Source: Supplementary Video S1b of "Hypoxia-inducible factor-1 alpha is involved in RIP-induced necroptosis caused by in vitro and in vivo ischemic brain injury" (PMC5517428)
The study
The authors use oxygen-glucose deprivation (OGD) of cultured mouse hippocampal neuronal HT-22 cells, and middle cerebral artery occlusion in mice, to model ischemic stroke and ask which cell death pathways are involved.

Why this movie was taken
It is part of choosing the OGD exposure time for this cell line. Cells in glucose-free DMEM under 95% N2 and 5% CO2 are followed for 16 h of OGD; a companion movie (S1a) shows normal culture. Imaging is by digital holographic microscopy (HoloMonitor M4, 633 nm laser), which reconstructs 3D cell structure from interfering wave fronts; no fluorescent marker is described. The single panel is a tilted 3D view. The colour bar runs from 0.74 µm (black/dark red) to 4.06 µm (yellow), presumably cell height or optical thickness. The scale at the top spans 215.5 µm; perspective makes distant cells look smaller. Images were taken every 20 min according to the methods; 48 frames fit about 16 h. No clock is printed.

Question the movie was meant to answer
Do the number, shape and attachment of HT-22 cells change during OGD, and if so, when and how?

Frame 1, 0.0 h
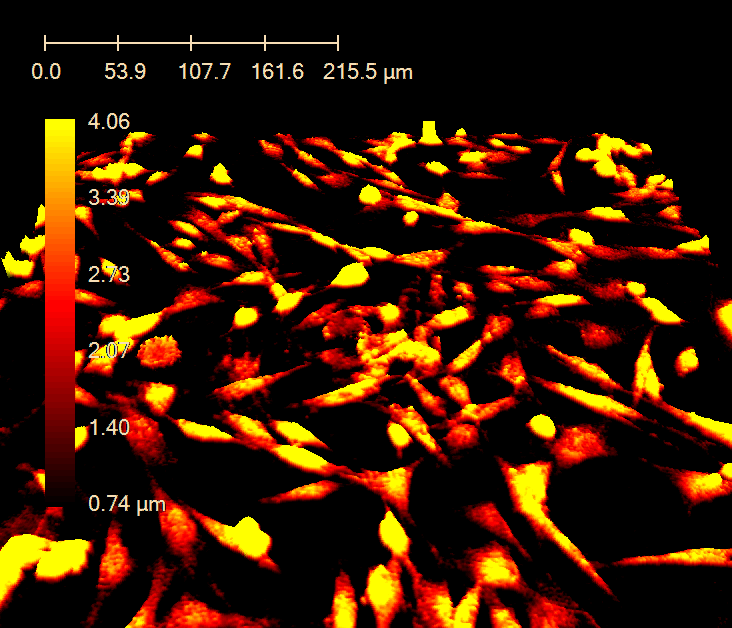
HT-22 cells are an immortalised, dividing mouse hippocampal line, and here they form a fairly dense adherent layer with gaps of bare substrate. Each cell holds its shape through integrin adhesions pulling against actin, with microtubules supporting its processes, and all of this costs ATP, as do the ion pumps that set cell volume. Removing glucose starves glycolysis, while replacing air with nitrogen deprives mitochondria of their electron acceptor, so OGD attacks both ATP sources at once. In other work HT-22 cells show little NMDA-receptor excitotoxicity, so any damage probably reflects energy failure and oxidative stress within the cells more than glutamate overload.

At the start most cells are well attached: spindle-shaped or triangular bodies taper into processes that often touch neighbours, and some thinner cells lie spread flat, showing that adhesion and the cytoskeleton are still working. A minority are compact, rounded and optically thick. These could be mitotic cells, loosely attached cells or cells already dying, and one frame cannot separate them. One round cell has a knobbly margin, possibly blebbing. Contrast comes from phase delay, so "height" also includes refractive index, and it saturates in the thickest cells. This is the baseline against which rounding, shrinkage and detachment can be judged.

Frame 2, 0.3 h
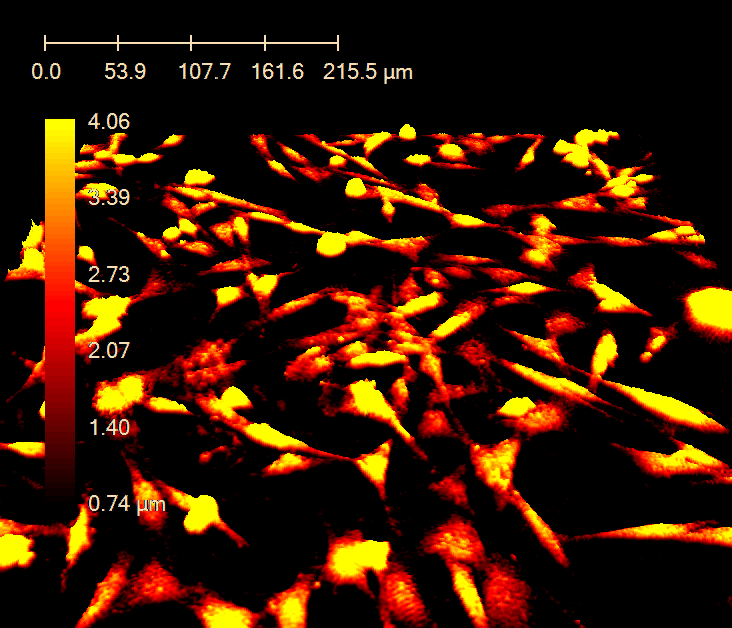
The HT-22 layer still has enough energy to hold on and remodel its shape: spindle and flattened cells remain attached, with no general rounding or loss. Residual dissolved oxygen and intracellular fuel probably buffer ATP this early. The shared displacement of many cells looks like field drift, so only changes relative to neighbours count as movement.

Some cells do rearrange. The ragged, thick central cluster has loosened into thinner patches and separate elongated cells. Below it, a triangular cell has drawn its body into a smaller, thicker form while keeping a thin strand to its neighbour, which fits actomyosin contraction against surviving adhesions. Further along, a long-tailed cell now narrows sharply where its body meets the tail, so it may be two overlapping cells. One round cell has become lower and more angular, possibly respreading, so roundness alone does not mean death. The knobbly cell can no longer be identified and may have detached or changed shape. Normal motility could explain these changes, and none is specific to OGD.

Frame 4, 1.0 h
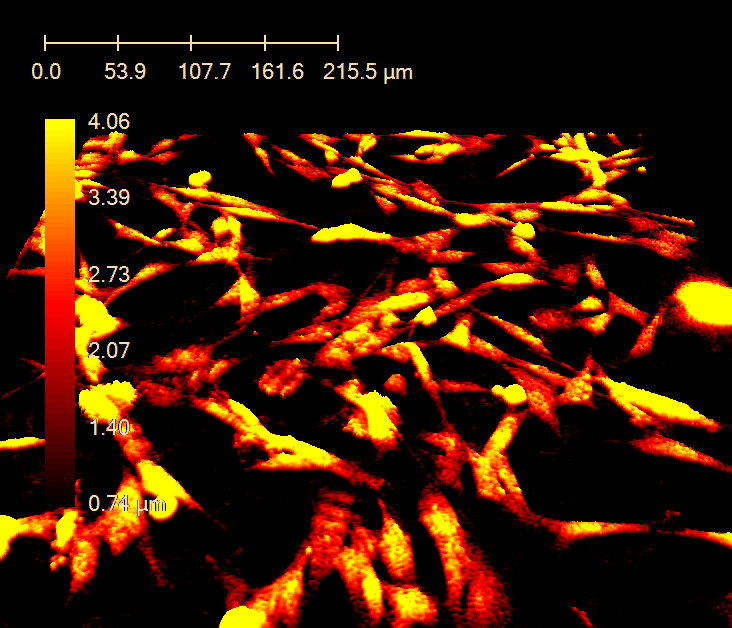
The HT-22 layer is spreading and elongating rather than failing, so the cells still have enough ATP for actin assembly, new adhesions and traction. Several compact cells lose their rounded form. One on the long upper strand of cells draws out into a low spindle, and a thick, blocky cell near the front of the layer is replaced by a broad thin patch beside a narrower cell by 0.7 h. That could be one cell respreading to uncover a neighbour, or two daughters separating after mitosis. These changes weaken the idea that the early round cells were mostly dying.

The triangular cell loses its visible strand to its neighbour, becomes a spindle by 0.7 h, then lies lower among the front cells, as expected for a migrating cell releasing an old attachment. The long-tailed cell has shortened its tail, and a few round cells persist. Recovery from the medium change could explain the spreading, probably sustained by residual oxygen and stored fuel. No widespread detachment is visible.

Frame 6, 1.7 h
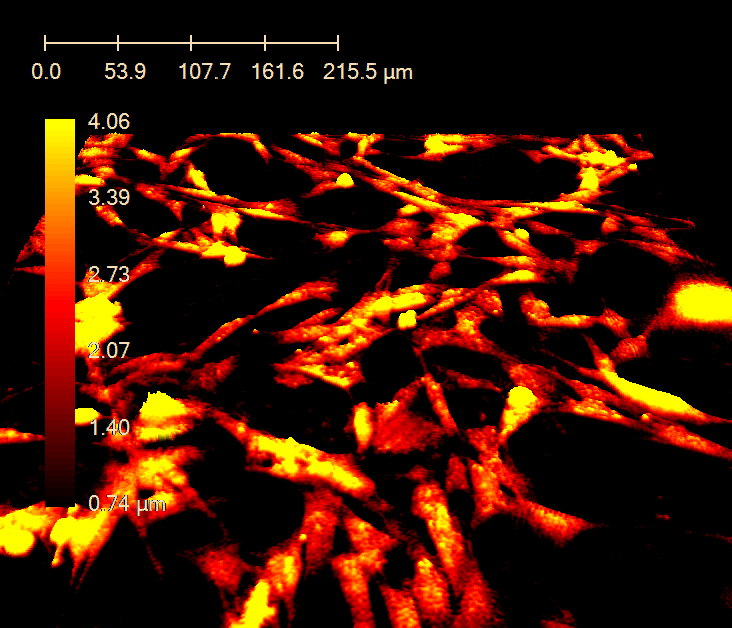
The HT-22 cells are still remodelling rather than detaching, so energy supply remains adequate for traction and spreading, though some processes are now being withdrawn. Near the centre, a thick cell opens into a low patch beside a thick remnant by 1.4 h. By 1.7 h the patch is a broad, thin sheet next to a narrow, thick spindle. This resembles the earlier blocky cell: one cell spreading away from a neighbour fits best, with daughters separating after mitosis possible.

Near the front, a long process reaching across bare substrate thins to a faint trace by 1.4 h, leaving a short, blunt arm. Actomyosin retraction after distal adhesions release is likely, although thinning below the display threshold could contribute. Farther back, cells border more rounded gaps, perhaps because they are pulling together into strands. A thick cell there becomes much smaller in outline, and a few round cells persist. Ordinary migration could produce all of this, so no OGD-specific injury is evident.

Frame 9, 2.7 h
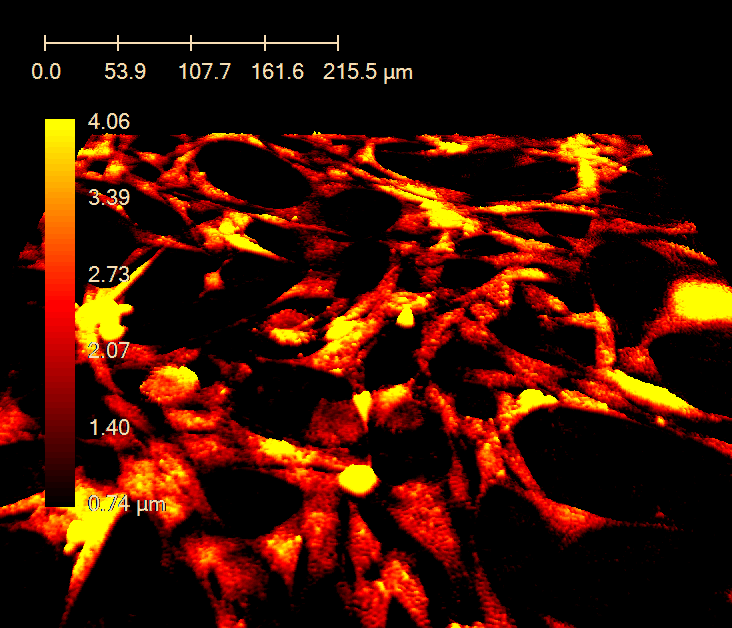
The HT-22 layer still holds together, but one cell now loses its spread form quickly. A long thick body near the centre of the front layer resolves into two parts by 2.0 h, so it was probably two overlapping cells. The forward part is a thick polygon at 2.4 h and a compact, smooth-edged ball by 2.7 h. Smooth rounding within about 20 min fits mitotic entry, when cortical actomyosin tension rises and adhesions are dismantled. Contraction before detachment or death is also possible; respreading as two daughters would favour mitosis.

Nearby, the narrow spindle stretches into a strand, then shortens into a teardrop. A thin patch spreads on one side of it while the broad sheet on the other shrinks and thickens at its rear edge, as active protrusion and retraction would produce. Elsewhere, cells remain joined in strands around rounded gaps. Continued traction argues against layer-wide energy failure, and one rounded cell cannot be attributed to OGD.

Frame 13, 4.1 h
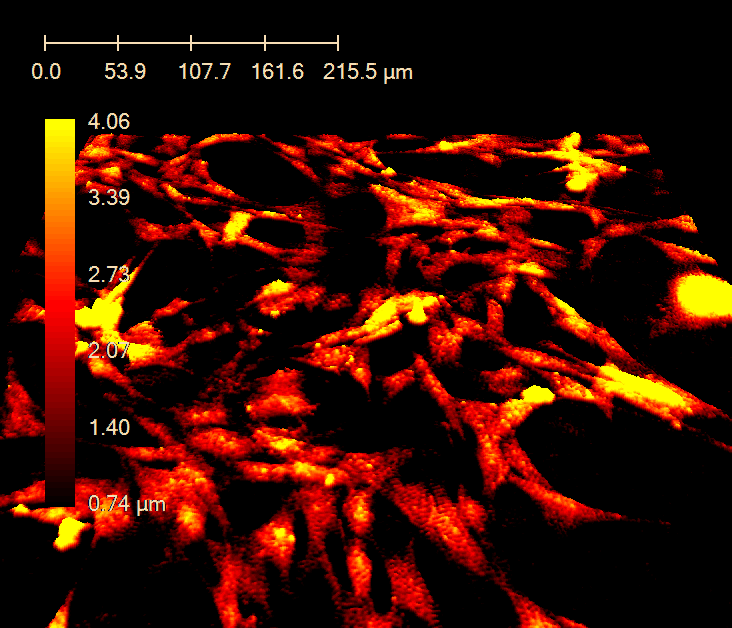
The HT-22 layer can still complete cell division under OGD. The cell that rounded at 2.7 h is still a smooth ball at 3.1 h, becomes two joined lobes by 3.4 h, and is replaced by 3.7 h by two elongated cells at an angle to each other, which are thinner by 4.1 h. This sequence settles the earlier ambiguity in favour of mitosis over death: an actomyosin ring probably cleaved the cell, then the daughters rebuilt adhesions and spread. Such work needs ATP, so energy failure is not yet layer-wide, though this cell may have committed to division beforehand.

Farther back, a thick cell compacts by 3.4 h, appears two-lobed at 3.7 h and is elongated at 4.1 h; a second division is possible, but overlap obscures it. The teardrop cell flattens and separates from its patch-like neighbour, which draws into a dome and then lowers, exposing substrate between them. A long thick body at the front left separates into a compact mass and a distant spindle, perhaps two cells parting. No widespread detachment is visible.

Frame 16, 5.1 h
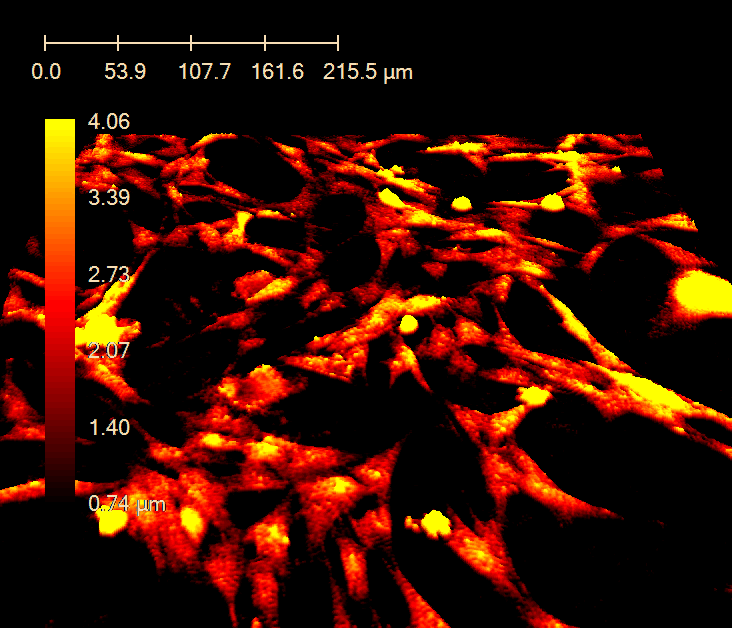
The HT-22 layer now shows division and possible injury side by side. In the front layer, a flat cell rounds up smoothly by 4.4 h, forms two lobes by 4.8 h, and by 5.1 h is replaced by two lower, spreading cells. This second clear division shows that some cells can still power cleavage and re-adhesion.

Nearby, another cell takes a different course. The free end of a broad, low cell, or a flat neighbour overlapping it, draws up into a compact thick cap by 4.8 h, opening bare substrate while the rest stays elongated and attached. By 5.1 h the cap is knobbly with small fragments alongside. Blebbing, as cortical actomyosin squeezes a weakening membrane–cortex link, fits early death and is the strongest candidate so far, although a retracting cell edge can also bleb or shed fragments, and so can a dividing cell.

More small balls also appear at the back by 5.1 h, where a long thick strand has thinned or broken up. These may be mitotic, detaching or dying cells. The ball beneath the central strand is older: it has stayed small and compact there since about 1.7 h without lasting cleavage, far too long for ordinary mitosis, so weak attachment or arrest is likelier. Most neighbours remain attached, so injury, if present, is patchy.

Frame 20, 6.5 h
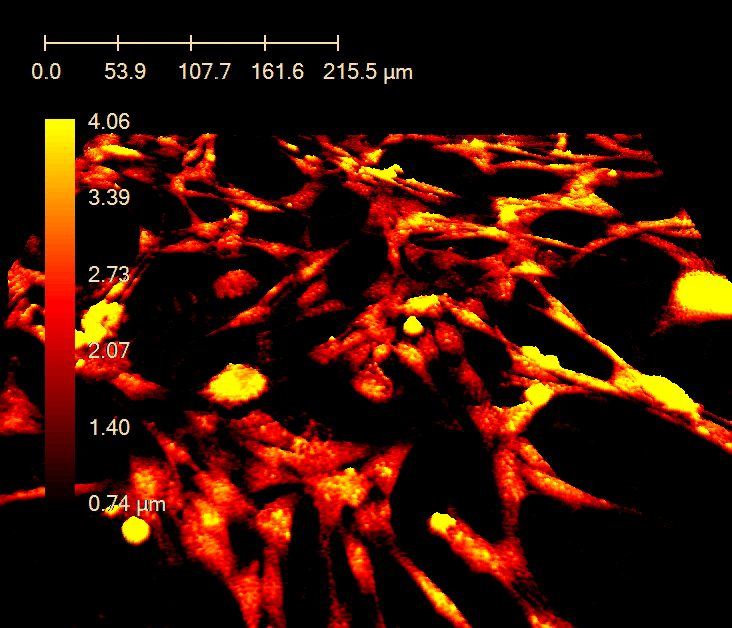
The HT-22 layer is still dividing more than it is dying. Toward the back, two balls that were ambiguous at 5.1 h become a row of small lobes by 5.8 h, then thick elongated cells that flatten by 6.5 h, so both probably divided. Nearer the centre, a spindle rounds up by 5.8 h, forms two joined bodies by 6.1 h and spreads into thin strands by 6.5 h. Cells therefore still have ATP for cleavage and re-adhesion.

The strongest death candidate is now less certain: the knobbly cap loses its fragments by 5.8 h and stays as a small, smooth thick end on the elongated cell, which fits a retracted edge of a living cell or a shrunken remnant stuck to it.

Other cells have stalled. A broad flat cell contracts from 5.4 h, looks two-lobed at 6.1 h, yet remains one thick body at 6.5 h. Slow mitosis, failed cleavage or injury-driven contraction are all possible. The small ball under the central strand has now stayed round for nearly 5 h, and the front-left one has been compact for about 2 h. Neither has divided, so mitotic arrest or weak attachment is plausible.

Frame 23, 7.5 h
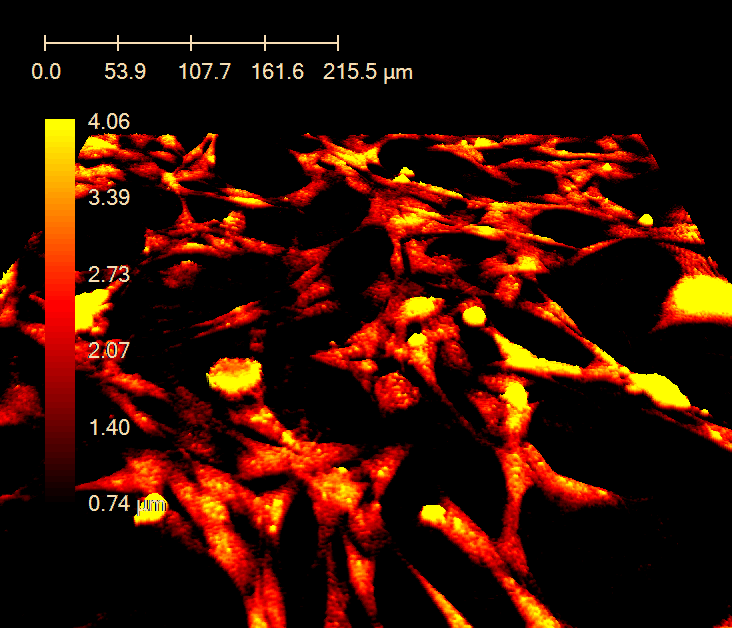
The HT-22 layer keeps its traction while a few cells give up their spread form, so any stress remains patchy. Toward the rear of the thick right-hand strand, a cell bulges by 6.8 h and a smooth ball lies apart from the strand's tapered end by 7.1 h. It stays round at 7.5 h, as does a second new ball farther back. Cortical contraction with loss of adhesion is likely, but 20 to 40 min of rounding cannot separate mitosis from early death.

The stalled thick cell has not divided, which makes ordinary mitosis less likely. Its upper surface looks dished by 7.1 h, but phase errors in such a thick cell could mimic collapse. The front-left ball shifts toward a spread neighbour and is irregular against it by 7.5 h; mobile and round for so long without dividing, it is probably weakly attached. Nearby cells lengthen into aligned spindles or extend thin sheets, so they can still power protrusion and re-adhesion.

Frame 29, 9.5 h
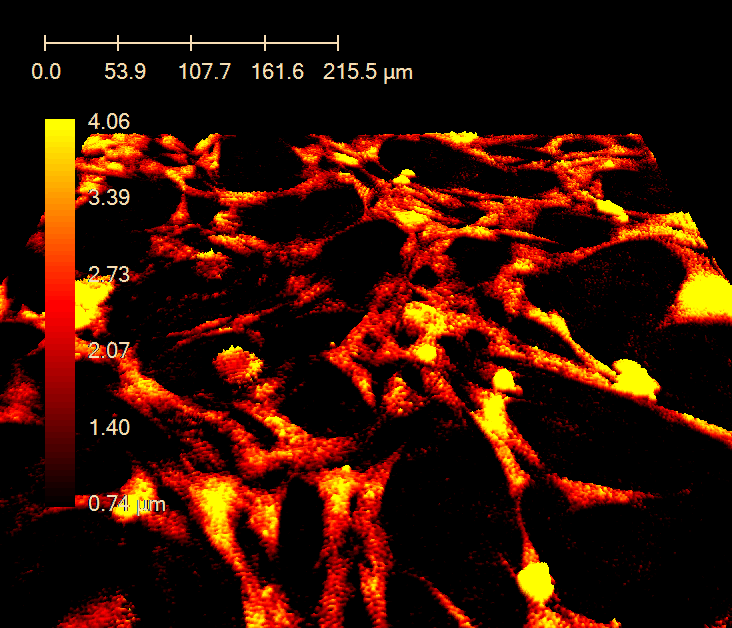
The HT-22 layer is still dividing, but abrupt retraction of single cells now shows that some attachments are giving way. The smooth ball beside the right-hand strand, ambiguous at 7.5 h, forms two lobes at 7.8 h, then lengthens into the neighbouring cluster and flattens by 9.5 h. This fits mitosis, with respreading that still needs ATP, though separate daughters cannot be followed.

The long front cell that carried the thick cap keeps its spindle form until 8.9 h, then within one 20-min step is replaced by a thick, lumpy mass at the strand's base. Stored actomyosin tension probably pulled it in once its rear adhesions failed. Migration, mitotic rounding or early injury could each do this. A cell on the right-hand strand also compacts.

The stalled cell reads progressively thinner over its centre from 7.8 h and dips sharply at 9.2 h, but its thick rim is back by 9.5 h. Cytosol lost through a leaking membrane would not return, so this dip is not evidence of lysis. Slow flattening, with phase errors in a very thick cell, could produce both the trend and the flicker. Most neighbours stay attached.

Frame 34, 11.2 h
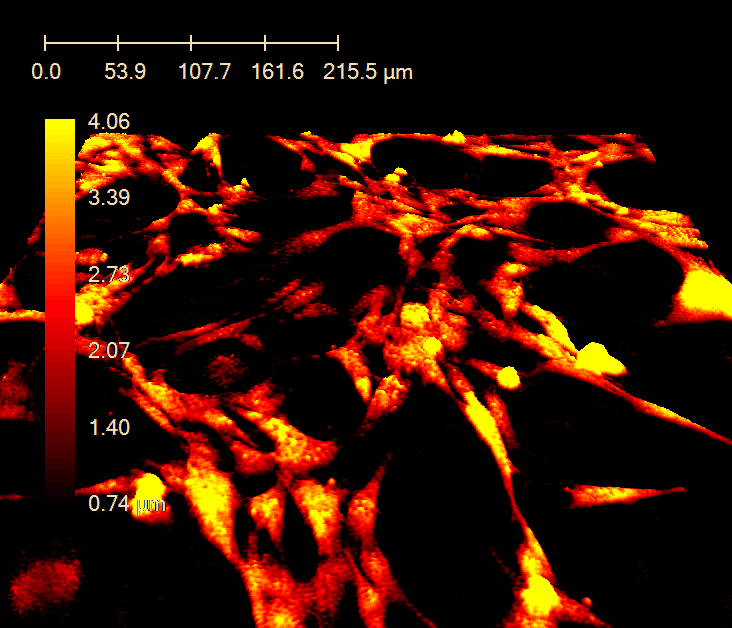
The HT-22 layer is still remodelling and probably dividing, and no cell shows clear lysis. The mass at the front strand's base, at the edge of view, swells into lobes by 10.2–10.6 h, separates into elongated bodies by 10.9 h and lengthens along the strand by 11.2 h. Rounding, lobing and respreading in that order fit division best, although overlap hides the cleavage. Far back on the right, a cell rounds beside a small persistent knob by 9.9 h, and two bodies at 10.2 h then lengthen and flatten. Division is possible, but the knob could account for the second body.

The stalled cell reads low until 10.2 h, gains a sharply bounded thick crescent by 10.6–10.9 h, then reads as a low oval at 11.2 h inside a smooth-edged clear area that its neighbours skirt. The sharp step suggests phase-wrapping, so the crescent need not be a real thickening. A low oval in a clear surround fits the nucleus of a very flat cell whose margins lie below the display threshold, so this cell has probably spread, without dividing, and survived.

Other cells pull back: the front-right spindle's link to the strand thins to a thread by 10.6 h and is lost by 11.2 h, while the compact cell on the right-hand strand shifts along it, still thick. Active actomyosin traction probably drives both, without widespread detachment.

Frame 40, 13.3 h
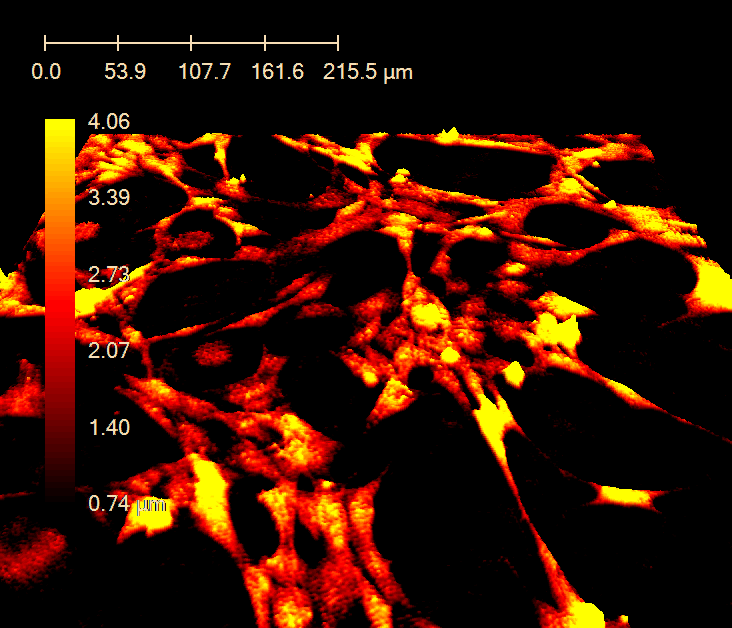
The HT-22 cells are now drawing in more than spreading, while most keep their anchors, so contractile tension appears to be outpacing protrusion. The front-right spindle shortens steadily into a thick bar with fine corner processes, one of which spans again to the strand at 12.3–12.6 h. The strand cell nearest it gathers from a slender spindle into a thick triangle above a long, thinning tail. Concave edges and taut tails fit actomyosin pulling against surviving adhesions. Early energy stress could favour this by slowing actin-driven protrusion, but ordinary migration could also produce it.

One link does give way: a process bowed across the left-hand gap straightens into a taut thread by 12.3–12.6 h and has parted by 12.9 h, as a fibre under tension would. The compact cell on the right-hand strand travels back and merges with a neighbour into a jagged clump by 12.3 h, leaving contact, respreading or early injury possible. The front-left thick cell changes from a smooth mound to an angular body with pointed arms, arguing against complete detachment.

No clear cleavage is visible in this interval. Faint oval patches inside smooth-edged gaps, including the one left by the stalled cell, are probably nuclei of very flat cells, so bare-looking gaps may hold cytoplasm below the display threshold.

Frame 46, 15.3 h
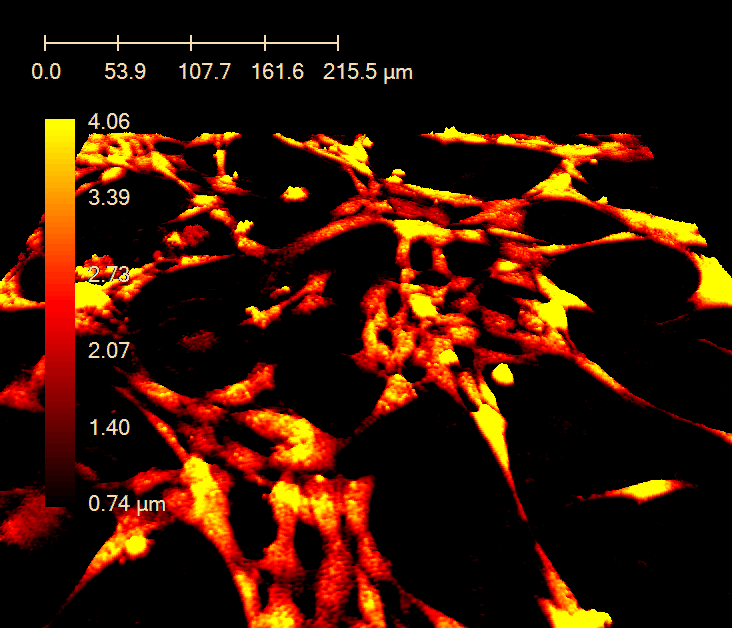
The HT-22 cells still re-extend after contracting, so the inward pull noted at 13.3 h was at least partly reversible. The front-left thick cell draws out a long pointed arm from 14.0 h and lowers into a spread body with one small thick knob by 15.3 h, while the front-right bar becomes a tapered spindle with fine tails. Both need actin assembly and gripping adhesions, hence some remaining ATP, and the front-left cell's respreading argues against irreversible injury.

Other attachments fail. A slender process bridging the left-hand gap is gone by 13.6 h, leaving a short body with a thick knob at its end, as elastic recoil and actomyosin retraction would produce. More gradually, the tail joining the thick triangular cell to the front cell thins until a short stretch drops out of view at 15.0–15.3 h, so that link is parting or drawn below the display threshold. Within the far-back gap, a compact body appears by 14.6 h and rounds by 15.0 h; it could be a very flat cell contracting or a floating cell settling.

The ball beside the central strand stays round without dividing, so weak attachment or injury is plausible. Gaps widen locally, but the layer has not detached.

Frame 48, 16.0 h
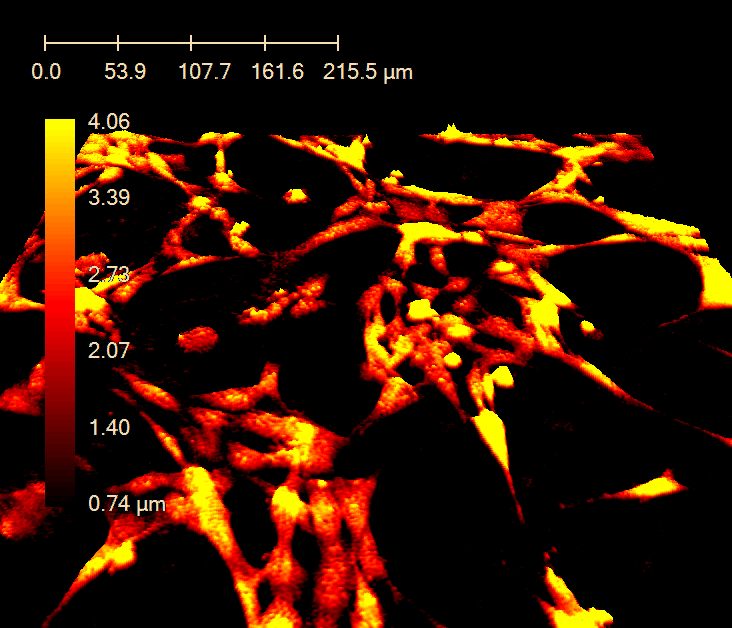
The HT-22 layer reaches 16 h of OGD attached but pulled tight, with cells losing links to one another. The thick triangular cell on the central strand stays anchored to the cluster, while the break in the tail that joined it to the front cell widens by 16.0 h and the front cell's end shortens into a jagged stump, as recoil after a tensed link parts would produce. The long process running forward from the right-hand strand also thins to a broken thread. The front-right spindle withdraws one fine tail and becomes blunt there.

In the left-hand gap, the short-bodied cell and its neighbour become lower, lumpy patches, perhaps from blebbing or early breakdown, while the oval patch of the once-stalled cell thickens, fitting a very flat cell gathering around its nucleus. A small ball appears beside the right-hand clump only at 16.0 h, so detachment, a shed fragment or a settling cell are all possible.

Overall, early spreading and division give way to retraction and wider gaps: cells covered about 38% of the view at 2.0 h and about 29% now. In the normal-culture companion movie, cover at the same height cut-off rises from about 26% to 57%, so the failure to fill the field is associated with OGD. Injury remains patchy and no mass detachment is seen.

